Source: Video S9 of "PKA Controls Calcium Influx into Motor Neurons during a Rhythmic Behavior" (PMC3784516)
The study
The authors examine the defecation motor program of C. elegans, a rhythmic behaviour, repeated roughly every 50 s in wild type, that includes contractions of posterior body wall muscle (pBoc) and of enteric muscles (Exp). They test what PKA and voltage-gated calcium channels do in the GABAergic neurons that control the enteric muscles, including DVB, which is imaged in the tail region.

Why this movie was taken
It is part of the tests of two calcium channel genes, unc-2 (P/Q-type) and egl-19 (L-type). The living young adult is an egl-19(n582); unc-2(lj1) double mutant, which is almost completely paralysed. The transgene vjIs64 expresses the calcium sensor GCaMP3 in AVL and DVB neurons (green, brighter when calcium rises). Single panel, widefield fluorescence, 40x oil objective, 4 frames per second; the 61 frames cover about 15 s of a 250 s recording, with the clock printed bottom right. No scale bar is given and no structures are labelled.

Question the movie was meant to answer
Does the GCaMP3 signal in DVB change during a defecation cycle in this double mutant, and if so where, when and how strongly, and which muscle contractions can be seen?

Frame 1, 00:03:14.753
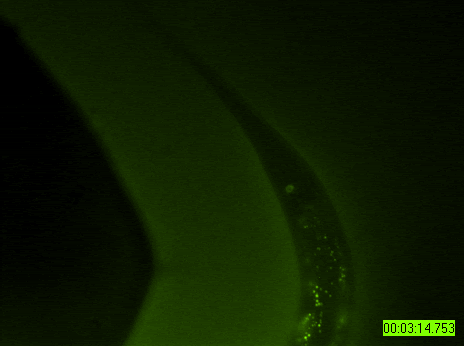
The defecation motor program couples a gut clock to muscles through a small neural relay. In wild type, calcium oscillations in the intestine set the roughly 50 s rhythm: protons released from the gut trigger pBoc, and a few seconds later the intestinal peptide NLP-40 activates the receptor AEX-2 on AVL and DVB. Known work places PKA downstream of this receptor, promoting calcium entry into the neurons. They then release GABA, which here excites the enteric muscles through the cation channel EXP-1 and produces Exp. This double mutant has impaired UNC-2 and EGL-19 channels, although egl-19(n582) only reduces EGL-19 function, so the recording asks whether DVB still generates a calcium rise when the gut clock fires.

DVB now appears to be at rest. Its soma, probably the small round cell in the tapering tail behind the gut, carries only a weak GCaMP3 ring around a darker centre, as expected if the sensor is largely kept out of the nucleus. No axon or synaptic region stands out. The bright specks toward the body are most likely autofluorescent gut granules, which mark the posterior intestine and can serve as fiducials for pBoc and Exp. A single frame cannot show whether any muscle is contracting.

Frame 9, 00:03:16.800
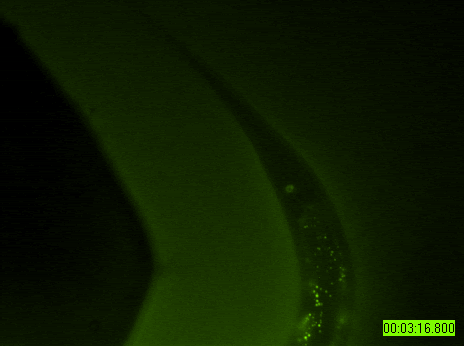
The tail stays quiescent, and DVB holds its resting calcium level. Over these two seconds the GCaMP3 ring around its soma neither brightens nor spreads into a visible process, and the gut granules keep their spacing from one another and from the soma. Neither posterior body wall muscle nor enteric muscle therefore shortens detectably.

This silence does not yet show that DVB has failed to respond. Without a pBoc, nothing visible indicates that the intestine has begun a cycle, so the animal is probably in the interval between motor programs, when NLP-40 drive to DVB should be low. Stillness alone is also weak evidence, since this mutant hardly moves. The interval does provide a steady baseline: granules displaced together would reveal a contraction, and a brighter soma without such displacement would be hard to attribute to movement.

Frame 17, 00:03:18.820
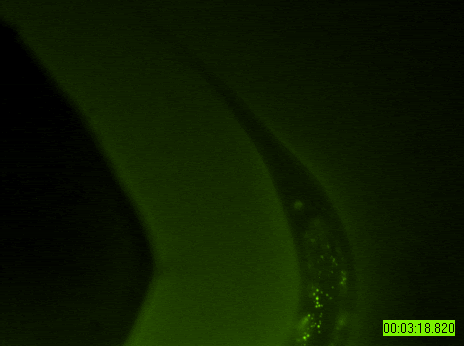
Posterior body wall muscle has begun to contract, most likely as the pBoc that opens a defecation cycle. The tail stays still until about 3:18.3, then by 3:18.5 DVB's soma and the tail tip start moving toward the body, and they are still moving at 3:18.8. The soma and nearby gut granules travel much farther than granules deeper in the body, so the tissue between them is shortening rather than the whole worm sliding.

In other work, pBoc needs no neural input: protons released by the intestine open PBO-5/PBO-6 channels on the muscle (PMC9374441). Its presence here would mean that the gut clock runs and that the remaining EGL-19 function is enough for this contraction.

DVB shows no clear calcium rise. Its GCaMP3 ring has blurred into a faint disc, probably because contraction moved it out of focus. In freely moving animals the later steps follow pBoc by about 3 to 4.5 s (PMC10349088, PMC4657007), and in this study's wild-type control recording DVB's process lights up about 6 s after pBoc starts, so the informative window lies several seconds ahead.

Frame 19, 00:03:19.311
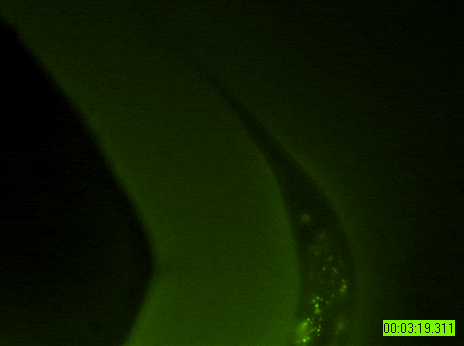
Posterior body wall muscle keeps shortening, about a second into the probable pBoc, though at the tail end it is starting to slow. DVB's soma is carried further toward the body, covering more ground up to 3:19.07 than after it. The brightest gut granules travel only about half as far but hold their pace, and the deepest visible ones barely move. The tissue nearest DVB has therefore done most of its shortening for this interval by 3:19.07, while tissue deeper in the body continues to compress. That may reflect contraction spreading forward, as expected if protons leave the intestine along a posterior-to-anterior calcium wave, but passive pulling on deeper tissue could look similar.

DVB still shows no calcium rise. Its GCaMP3 signal remains a faint disc, without a bright soma or visible process. Continuing defocus could hide a small change, and this is still earlier than the usual wild-type response, so silence here does not yet mean failure. Nothing resembles a separate Exp.

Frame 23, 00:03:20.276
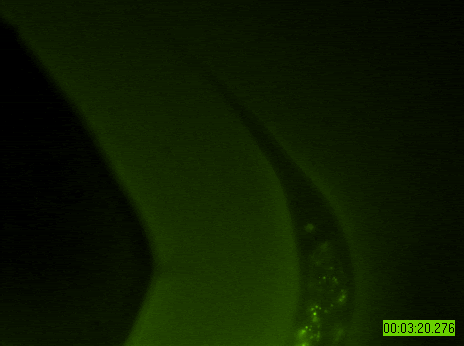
Posterior body wall muscle continues the probable pBoc, but the compression now lies mostly farther forward. DVB's soma and the gut granules closest to it move toward the body almost as a unit, with little change in their spacing, at a fairly even pace that eases slightly near 3:20.3. The brighter granules deeper in the gut travel about four-fifths as far, up from half before. The tail has therefore largely finished shortening and is being drawn along by tissue ahead of it. This fits a contraction that spreads forward, although passive pulling through a stiffened tail remains possible.

DVB still shows no convincing calcium rise. Its GCaMP3 disc stays dim and blurred, and no process lights up. Only about two seconds have passed since contraction began, well short of the roughly 6 s at which DVB responds in the wild-type control, so silence is expected here. No separate enteric muscle contraction (Exp) is visible.

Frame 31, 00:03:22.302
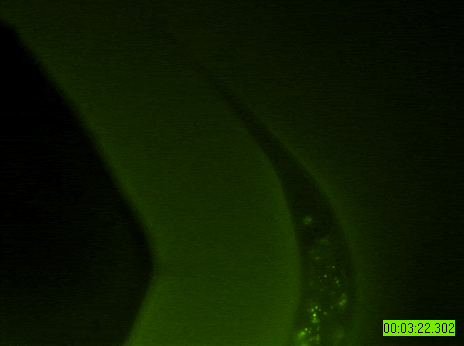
Posterior body wall muscle has reached the peak of the probable pBoc, held it and begun to relax. DVB's soma finishes its shift toward the body by about 3:20.5 and stays nearly still until about 3:21.6. It then moves back toward the tail tip, with the largest step by 3:21.8 and slower movement after that. Gut granules nearest DVB follow by a smaller amount and the brightest deep granules barely move, so the tissue between them is lengthening again. Relaxation is therefore most visible at the tail end, where shortening was first seen, probably as protons outside the muscle are cleared and its calcium falls.

DVB's GCaMP3 signal stays dim through the plateau and early relaxation, about a fifth weaker than at rest because the soma is blurred, and no process lights up. Contraction began about four seconds ago. In the wild-type control DVB fires later than this, near 6 s and with relaxation well under way, so the silence does not yet mean failure. The smooth lengthening does not resemble the brief twitch of Exp.

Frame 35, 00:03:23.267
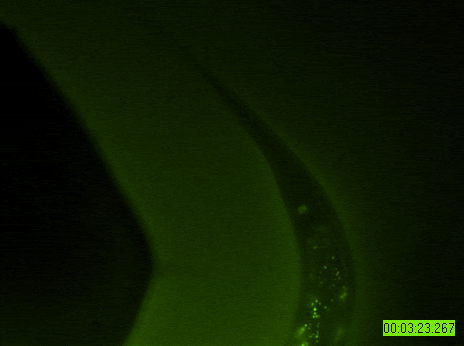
Posterior body wall muscle resumes relaxing after a brief lull, and the lengthening now reaches farther forward. DVB's soma hardly moves until about 3:22.5, then is carried steadily toward the tail tip through 3:23.3. This time the gut granules follow: those nearest DVB travel almost as far, while the brightest deep ones, nearly still during the first relaxation step, join after about 3:22.8 and cover roughly half the distance. Relaxation therefore probably follows the same tail-to-front order as contraction, although elastic recoil of the cuticle and stretched tissue could contribute.

DVB still shows no clear calcium rise. Its GCaMP3 signal is resolving again into a dim ring around a darker centre, though not yet as crisp as at rest, and no process lights up. About five seconds have passed since contraction began. With relaxation under way, the animal is only now entering the phase at which DVB fires in the wild-type control, so the next second or two are the real test. The sustained, smooth lengthening gives no sign of a separate Exp twitch.

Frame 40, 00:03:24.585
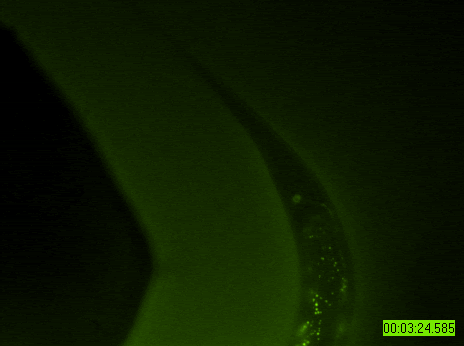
DVB now begins a calcium rise in its process, on time but weak and slow. A thin line bending from near the soma toward the body appears faintly at 3:23.9 and grows steadily through 3:24.6. The bend matches the synaptic region that lights up in this study's wild-type control. The rise starts about 5.5 s after the probable pBoc began, close to the 6 s seen there, so NLP-40 drive from the gut has probably reached DVB. In the control, however, this region jumps to near-full brightness within a quarter of a second, whereas here it climbs for at least 0.7 s. That fits small, graded calcium entry rather than a regenerative spike, as expected with UNC-2 and EGL-19 impaired.

Refocusing alone explains it poorly. DVB's soma is still slightly less crisp than at rest, yet at rest this stretch could not be seen. The soma's GCaMP3 ring does not brighten beyond its resting level, so the response is confined to the process.

Posterior body wall muscle is meanwhile finishing its relaxation. The soma makes its largest move toward the tail tip by 3:23.5 and then slows; gut granules nearest it travel almost as far and the deep ones about a third as far, so most remaining lengthening lies within the granule-filled region. No Exp twitch is visible.

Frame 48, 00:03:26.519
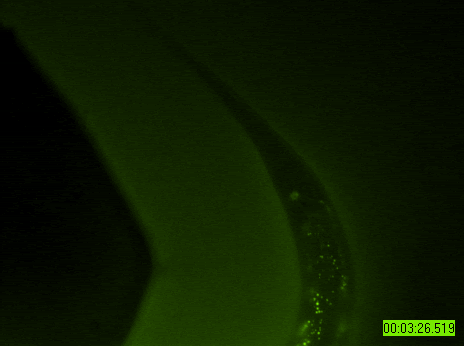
DVB's weak calcium response reaches its peak. The signal in its process keeps climbing until 3:25.3 to 3:25.6, about seven seconds after the probable pBoc began, and is strongest at the bend toward the body, the probable synaptic region. It then falls by about a quarter by 3:26.5. The soma's GCaMP3 ring keeps its resting brightness and sharpness throughout, so neither a focus change nor a rise spread through the cell accounts for the change. Calcium has probably entered mainly near the output synapses, through residual EGL-19 or another channel. The rise takes about 1.7 s, against a single-frame jump in the wild-type control.

Posterior body wall muscle finishes relaxing by about 3:25.3, with the spacing of soma and granules nearly restored although all sit slightly closer to the body than before.

Just after the calcium peak, the gut makes a small, brief movement. Between 3:25.6 and 3:26.0 the gut granules shift toward the body, by about a tenth of their pBoc excursion in the mid and deep gut and less near DVB, and most of this reverses by 3:26.3. DVB's soma and process stay put, and no gut contents leave. This is far short of the Exp in the wild-type control, where DVB is jerked forward as the gut empties. It may be a feeble enteric muscle contraction, or a pull from contraction farther forward, out of view.

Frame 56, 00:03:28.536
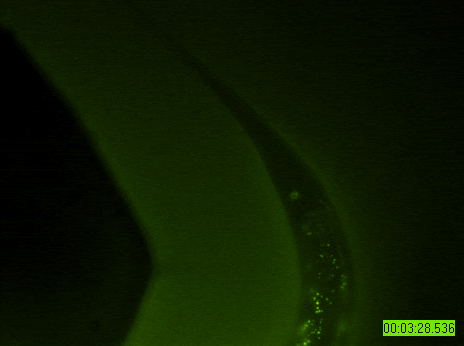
DVB's calcium response decays while the rest of the system lies still. Between 3:26.5 and 3:28.5 the signal in its process falls to about half, roughly a third of its peak, although the soma and gut granules hold their positions and the soma's GCaMP3 ring stays dim but sharp. Because nothing moves or defocuses, the fading is best read as calcium being cleared and GCaMP3 returning slowly toward baseline. It also supports reading the earlier brightening as a real rise.

Posterior body wall muscle stays relaxed and enteric muscle shows no twitch, so this cycle has a pBoc and a weak synaptic calcium response without a recognisable Exp. The gut clock and its signal to DVB probably both worked, but the neuron's response was too small or slow to drive expulsion. In other work, egl-19;unc-2 doubles never fire complete action potentials in AVL and expulsion is lost (PMC9120479), which fits. The movie cannot tell the two channels apart or place the defect wholly within DVB, because both genes are mutant throughout the animal: reduced EGL-19 in enteric muscle could also weaken Exp.

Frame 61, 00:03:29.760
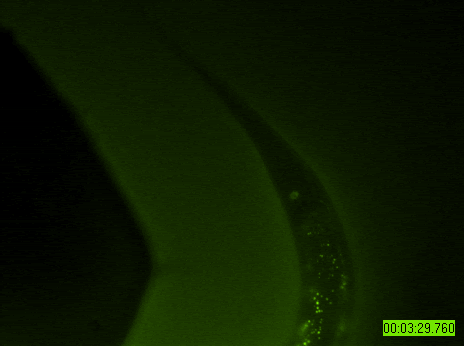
The defecation system is back in its resting interval as the clip ends, with only a trace of DVB's calcium response left. DVB's soma and the gut granules keep their positions from 3:28.5 to 3:29.8, so neither posterior body wall muscle nor enteric muscle shortens detectably. The process fades further and is barely visible in the last frame, while the soma's GCaMP3 ring remains dim around its darker centre.

More than four seconds after the peak no second response and no Exp has followed, so the output step failed in this cycle rather than being late. Two limits remain. GCaMP3 decays slowly and says nothing about GABA release, so how much transmitter DVB released is unknown. AVL, the other neuron driving Exp, lies in the head, outside the field, so its contribution is unknown too. One cycle also cannot show how often this double mutant still responds, or whether the gut clock keeps its normal rhythm.

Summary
The intestine's calcium clock drives the defecation motor program. In other work, gut protons trigger pBoc directly in posterior body wall muscle, and NLP-40 activates DVB and AVL, whose GABA excites enteric muscles to produce Exp. Here the tail was quiet from 3:14.8, with a dim GCaMP3 ring in DVB's soma and no visible process. Posterior body wall muscle began a probable pBoc at about 3:18.3 to 3:18.5, drawing the soma and gut granules toward the body. Shortening appeared first near DVB and then farther forward, peaking near 3:20.5. The muscle held until about 3:21.6, then relaxed with a brief lull until about 3:25.3. As relaxation was ending, DVB's process lit up: faint at 3:23.9, strongest at 3:25.3 to 3:25.6, down to about half by 3:27.5 to 3:28 and nearly gone at 3:29.8. The soma did not brighten. The gut gave a small, brief shift toward the body at 3:25.8 to 3:26.0, but no recognisable Exp or emptying followed. The clock and its signal to DVB therefore probably worked, while the calcium response was weak, slow and not followed by expulsion, as expected if UNC-2 and EGL-19 support DVB's spike.

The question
Yes, weakly. GCaMP3 rises in DVB's process, strongest at the bend that matches the synaptic region lit in the wild-type control; the soma shows no detectable rise. It begins about 5.5 s after the probable pBoc starts, close to the 6 s in that control, peaks at about 7 s and decays over several seconds. Nothing is seen there at 3:19.3 or 3:22.3, and only a trace at 3:29.8. Refocusing is a poor explanation, because the process was invisible at rest with the soma sharper, and faded after 3:26.5 with the tail still. The rise took about 1.7 s, against a single-frame jump in the control. One clear muscle contraction is visible, the probable pBoc; no Exp is recognised, only a small gut movement just after the calcium peak. Strength cannot be compared exactly between animals, because the wild-type recording uses a different, brighter transgene. One cycle cannot separate UNC-2 from EGL-19 or show how often DVB still responds.

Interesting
1. DVB's response was on time but slow and weak. NLP-40 signalling probably arrived normally, and residual EGL-19 or another calcium channel let in a small, non-regenerative calcium current. Confidence is high that the process brightened and moderate for the cause. Many cycles could be scored in the double and both single mutants, with DVB-specific rescue and a second, calcium-insensitive marker to rule out focus.

2. Shortening, and largely relaxation, appeared near DVB before reaching farther forward. Muscle may follow an intestinal calcium and proton wave, but passive pulling could mimic this. Confidence is moderate for the order and low for its cause. Intestinal calcium, pH and muscle calcium could be imaged along the body.

3. The gut shifted toward the body by about a tenth of its pBoc excursion just after DVB's calcium peak, while DVB stayed still. A little GABA may have produced an abortive enteric muscle contraction, or an anterior body contraction may have tugged on the gut. Confidence is high for the movement and low for its cause. Enteric muscle calcium could be imaged together with DVB, with and without EXP-1, while keeping the head in view.

